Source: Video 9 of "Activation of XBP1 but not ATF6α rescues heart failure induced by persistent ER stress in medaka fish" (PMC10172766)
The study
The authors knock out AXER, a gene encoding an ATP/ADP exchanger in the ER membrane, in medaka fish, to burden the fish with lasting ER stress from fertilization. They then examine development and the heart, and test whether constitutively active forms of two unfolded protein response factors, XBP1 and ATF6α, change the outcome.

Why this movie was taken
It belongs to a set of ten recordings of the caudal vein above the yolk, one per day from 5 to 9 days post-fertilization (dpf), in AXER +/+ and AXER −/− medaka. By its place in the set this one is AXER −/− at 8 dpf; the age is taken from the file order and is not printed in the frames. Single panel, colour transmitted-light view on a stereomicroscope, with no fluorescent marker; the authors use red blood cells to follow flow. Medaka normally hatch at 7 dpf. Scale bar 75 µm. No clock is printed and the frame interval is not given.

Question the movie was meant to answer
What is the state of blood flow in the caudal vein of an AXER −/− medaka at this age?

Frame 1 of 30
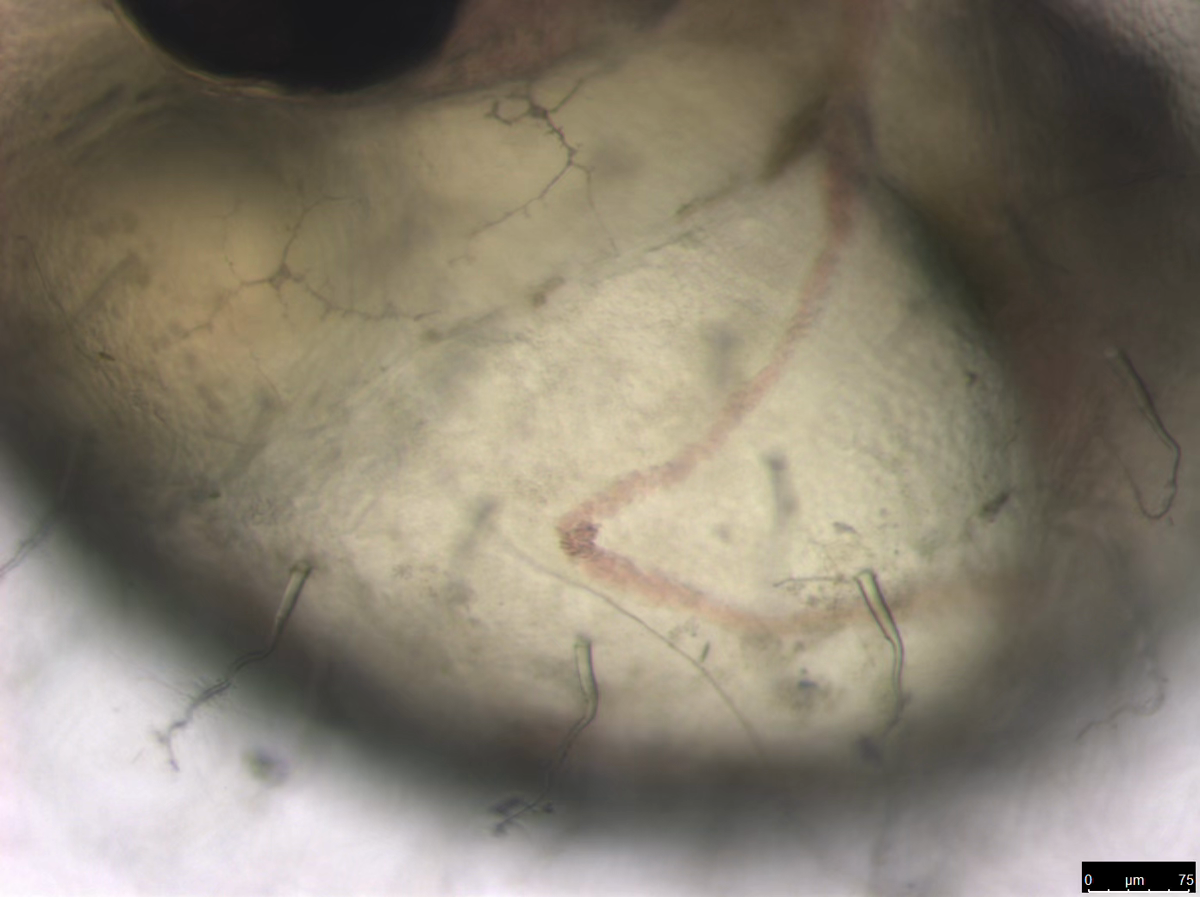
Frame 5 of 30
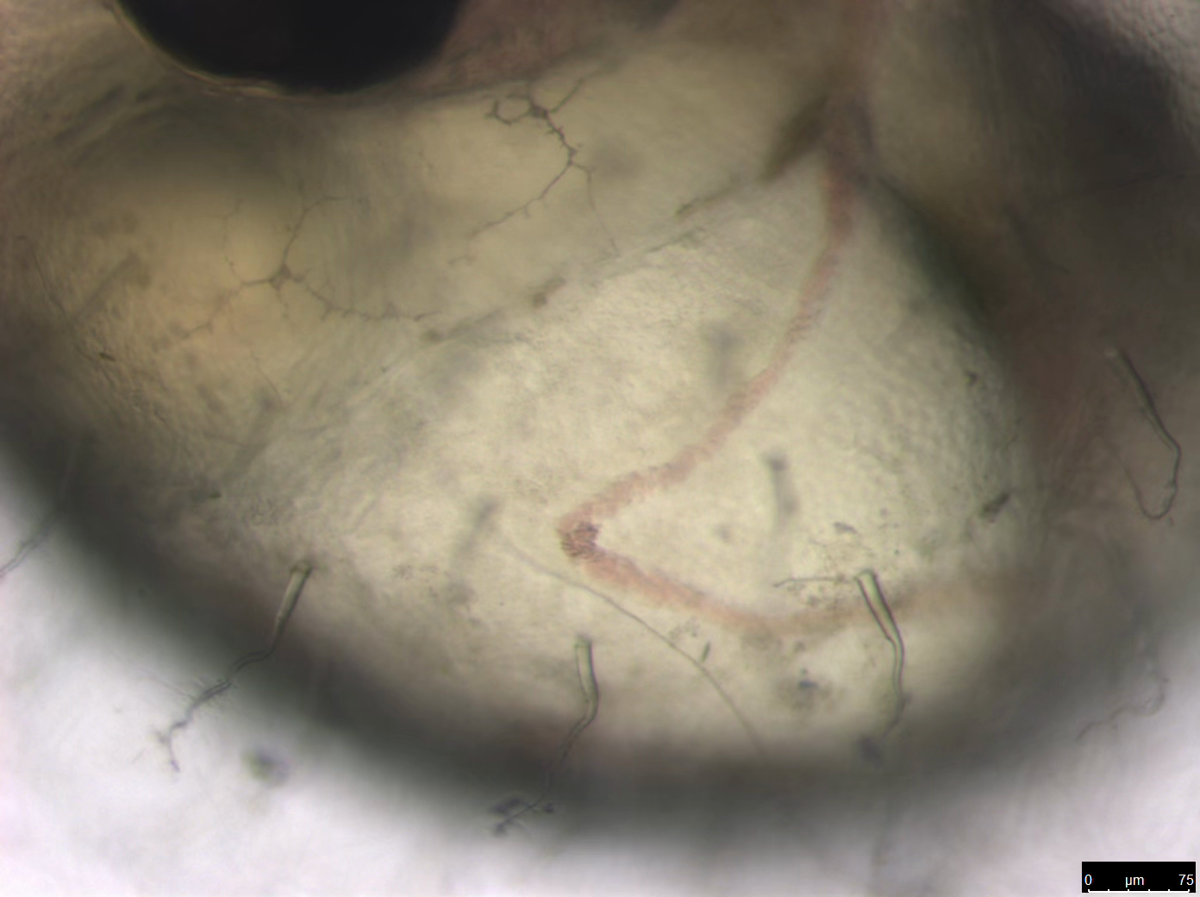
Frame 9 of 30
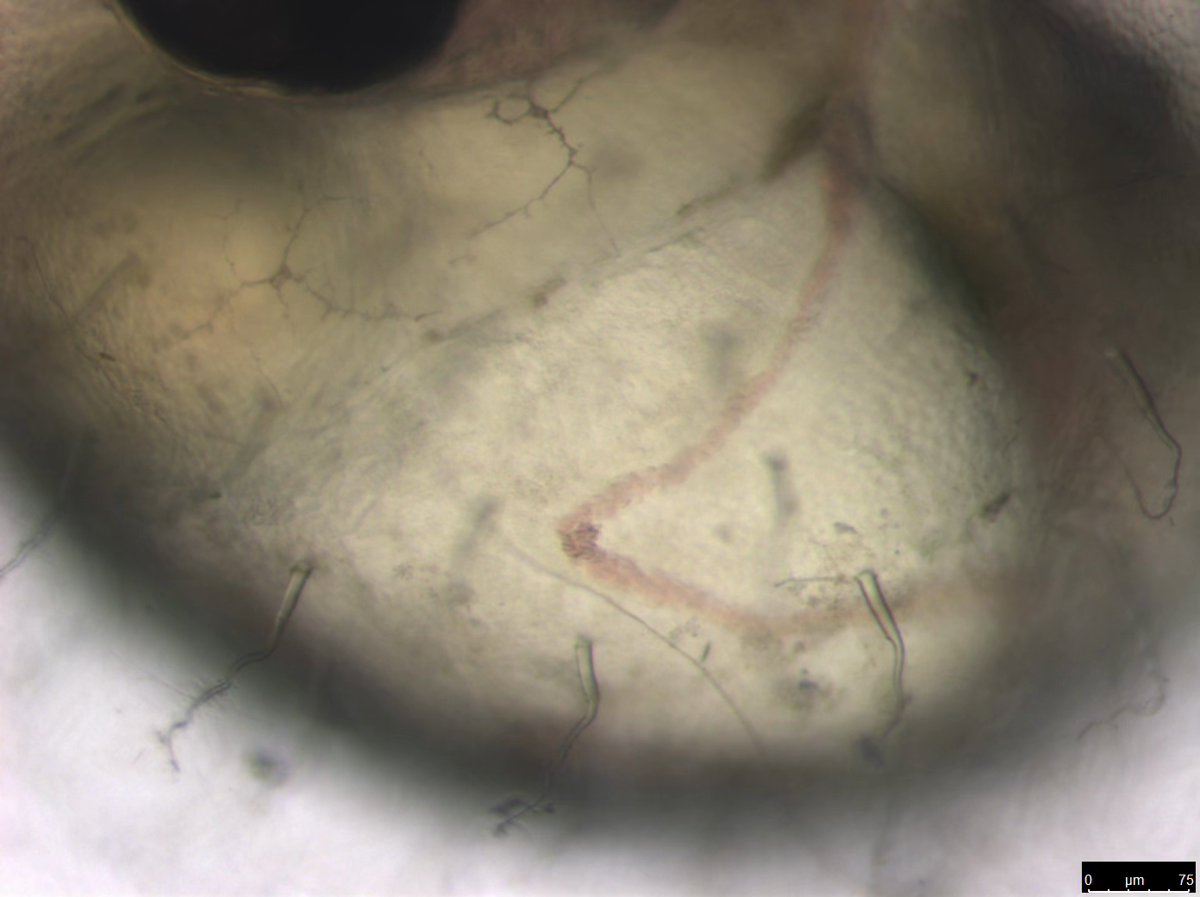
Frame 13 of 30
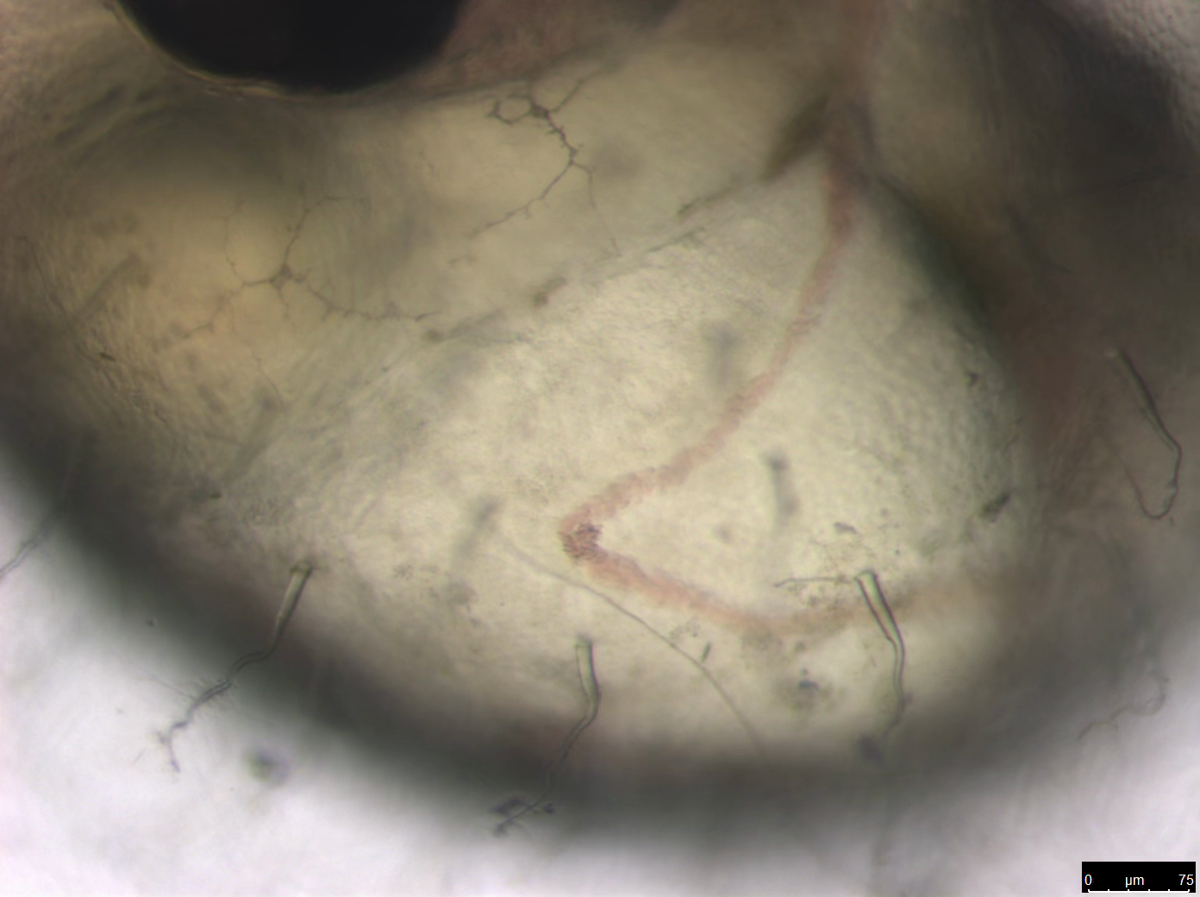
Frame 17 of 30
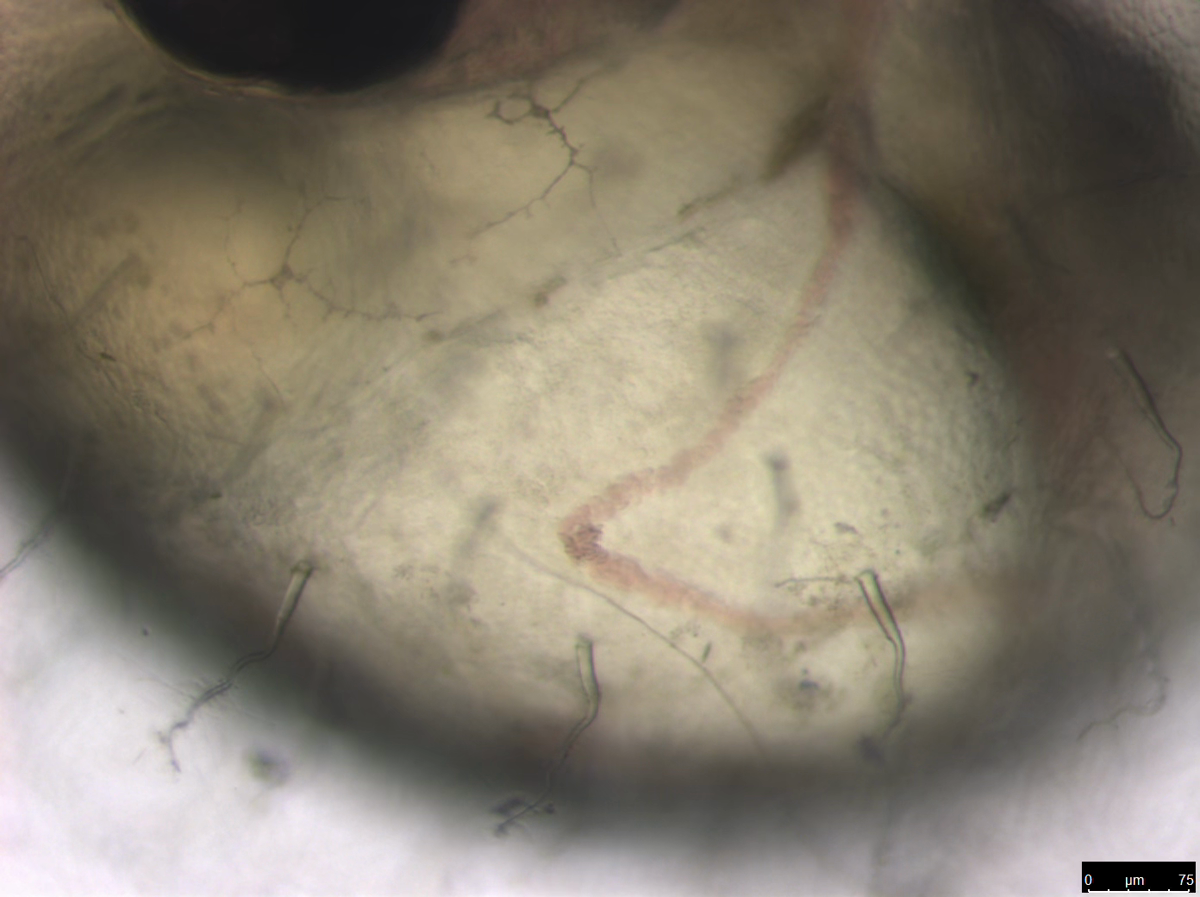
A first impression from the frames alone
A regular probable heartbeat runs beside almost motionless venous blood. By the earlier tracking, the red-cell column slides one way at about 0.3 to 0.5 µm per frame upstream of the bend, with no resolved pulse. The shading beneath fixed melanophores rises and falls about three times in ten frames. The contact sheets agree that the vein stays filled and hardly changes, but they are too coarse to re-measure the creep. Venous return normally follows cardiac output, so rhythm and transport look uncoupled. Inference: each beat ejects little, valves leak, or resistance is high elsewhere. The background asks about flow but does not predict a retained rhythm with nearly lost transport.

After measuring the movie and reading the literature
Heart beats on while yolk-vein blood barely moves
In one mutant fish embryo a probable heartbeat stays regular while blood in the yolk vein moves more than a hundred times less per frame than in one normal embryo of the same age, which fits the paper's own account of a heart that still beats but ejects almost nothing.

What cannot be tested comes first: stroke volume, valves, resistance and absolute beat rate are beyond this movie, and each age is one embryo.

A fish embryo's venous return should follow what its heart ejects. In this AXER −/− embryo at 8 dpf the two have come apart. Shading between eye and yolk oscillates at 0.30 cycles per frame (R2 0.97-0.98, 0 of 200 permutations as good), while other blocks are flat. Red cells in the yolk vein slide one way at about 0.16-0.45 µm per frame; strips beside the vein hardly move. No pulse is resolved beyond tissue shaking, so a pulse below about 0.15 px is not excluded.

A similar rhythm appears in 6 of 6 movies and serves as a rough clock. Cells move 67-72 px per frame in two WT embryos, 44 px in KO at 6 dpf, 3-5 px in KO at 7 dpf, 0.2-0.6 px here, and not measurably in KO at 9 dpf, where the rhythm continues. The listed refutation, normal flow filmed very fast, therefore fails. The movies cannot show a faster heart in mutants: frame rates are unstated, folding would reverse the KO8/WT8 ratio, and the 9 dpf KO embryo matches WT.

The best explanation is late heart failure with little ejection. The evidence is in the paper's other fish: at 8 dpf the KO ventricle is almost the same length in systole and diastole (Fig 4B), the atrium is stretched, the pericardium is full of fluid and the rate is raised (Fig 5). At 7 dpf red-cell swings in the chambers are small (Fig 7C). Fig S4 shows the raised rate again at 6 dpf. So "each beat ejects little" is supported by the paper, not measured here. Leaking valves, resistance elsewhere and tamponade remain untested; the bend is not fully blocked, because cells creep past it.

The paper states that flow almost stops at 8 dpf and stops at 9 dpf before death by cardiac arrest, with more beats per minute from 6 dpf. The finding is therefore in the source. Beating without circulation is also known in a medaka versican mutant. What is left is small: creep numbers, no resolved pulse, and rhythm over static blood in one 9 dpf embryo. The shift in frames 25-30 is the yolk relaxing after a twitch.

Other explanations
1. Creep is normal flow filmed very fast: rejected (about 2%). On the shared heart clock (0.24-0.32 cycles/frame) the WT8 embryo moves about 110-320 times further per frame. Folding at this sampling could change that by only a few-fold.
2. Shading is not the heart but jitter, flicker or jaw/gill movement: about 5%. Other blocks do not share it in 5 of 6 movies; in KO9 one yolk block (R2 0.77, SD 0.18) carries the heart frequency weakly, and so does nearby tissue, as tissue shaken by a heart would.
3. Valve leak: possible contributor (about 25%), untested. No back-and-forth flow in the vein, which neither shows nor excludes it.
4. Raised resistance, obstruction elsewhere, or tamponade by the effusion: possible contributor (about 30%), untested. Effusion is large; cells are packed at the bend but still creep past it. Rivals 3 and 4 can coexist with low ejection.
5. Drift or yolk movement: rejected for frames 1-22. The shift in frames 25-30 IS yolk relaxation after a twitch.

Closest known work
Nearest: the source, PMC10172766 (opened): same fish, same loss of flow with a beating heart. It does not plot both from one recording. Left as new: creep numbers, no resolved pulse, and rhythm over static blood in one 9 dpf embryo.
PMC6603046 (opened): medaka versican mutant with no blood flow despite continuous peristaltic heartbeats. Same: beat without circulation. Differs: early failure of looping and vessel lumen.
PMC3197495 (opened): β-lapachone zebrafish, reduced fractional shortening, edema, circulation lost. Differs: slow irregular beat, erythrocyte loss.
PMC1523202 (opening of abstract only): zebrafish cadherin2 mutant with enlarged pericardial cavity; a lead only.

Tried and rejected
Venous pulse at heart frequency in the main movie: bend R2 0.58-0.66 and mid-limb 0.37-0.40, but neighbouring tissue jitters by 0.05-0.15 px at that frequency; not claimed, and not excluded below about 0.15 px.
Pulse in V8: R2 0.07-0.15 at heart frequency; V8 flow is also not steady, slowing from 6.3-6.9 to 4.5-4.9 px/frame in two segments.
Raised heart rate from the movies: not supportable (frame rate unknown, KO9 equal to WT8).
Flow surge after the twitch: bend 17 px, but yolk left of the vein also 17 px.
First hand-drawn V3 and V7 paths missed the vein and were redrawn. A check failed and was rerun as a check.

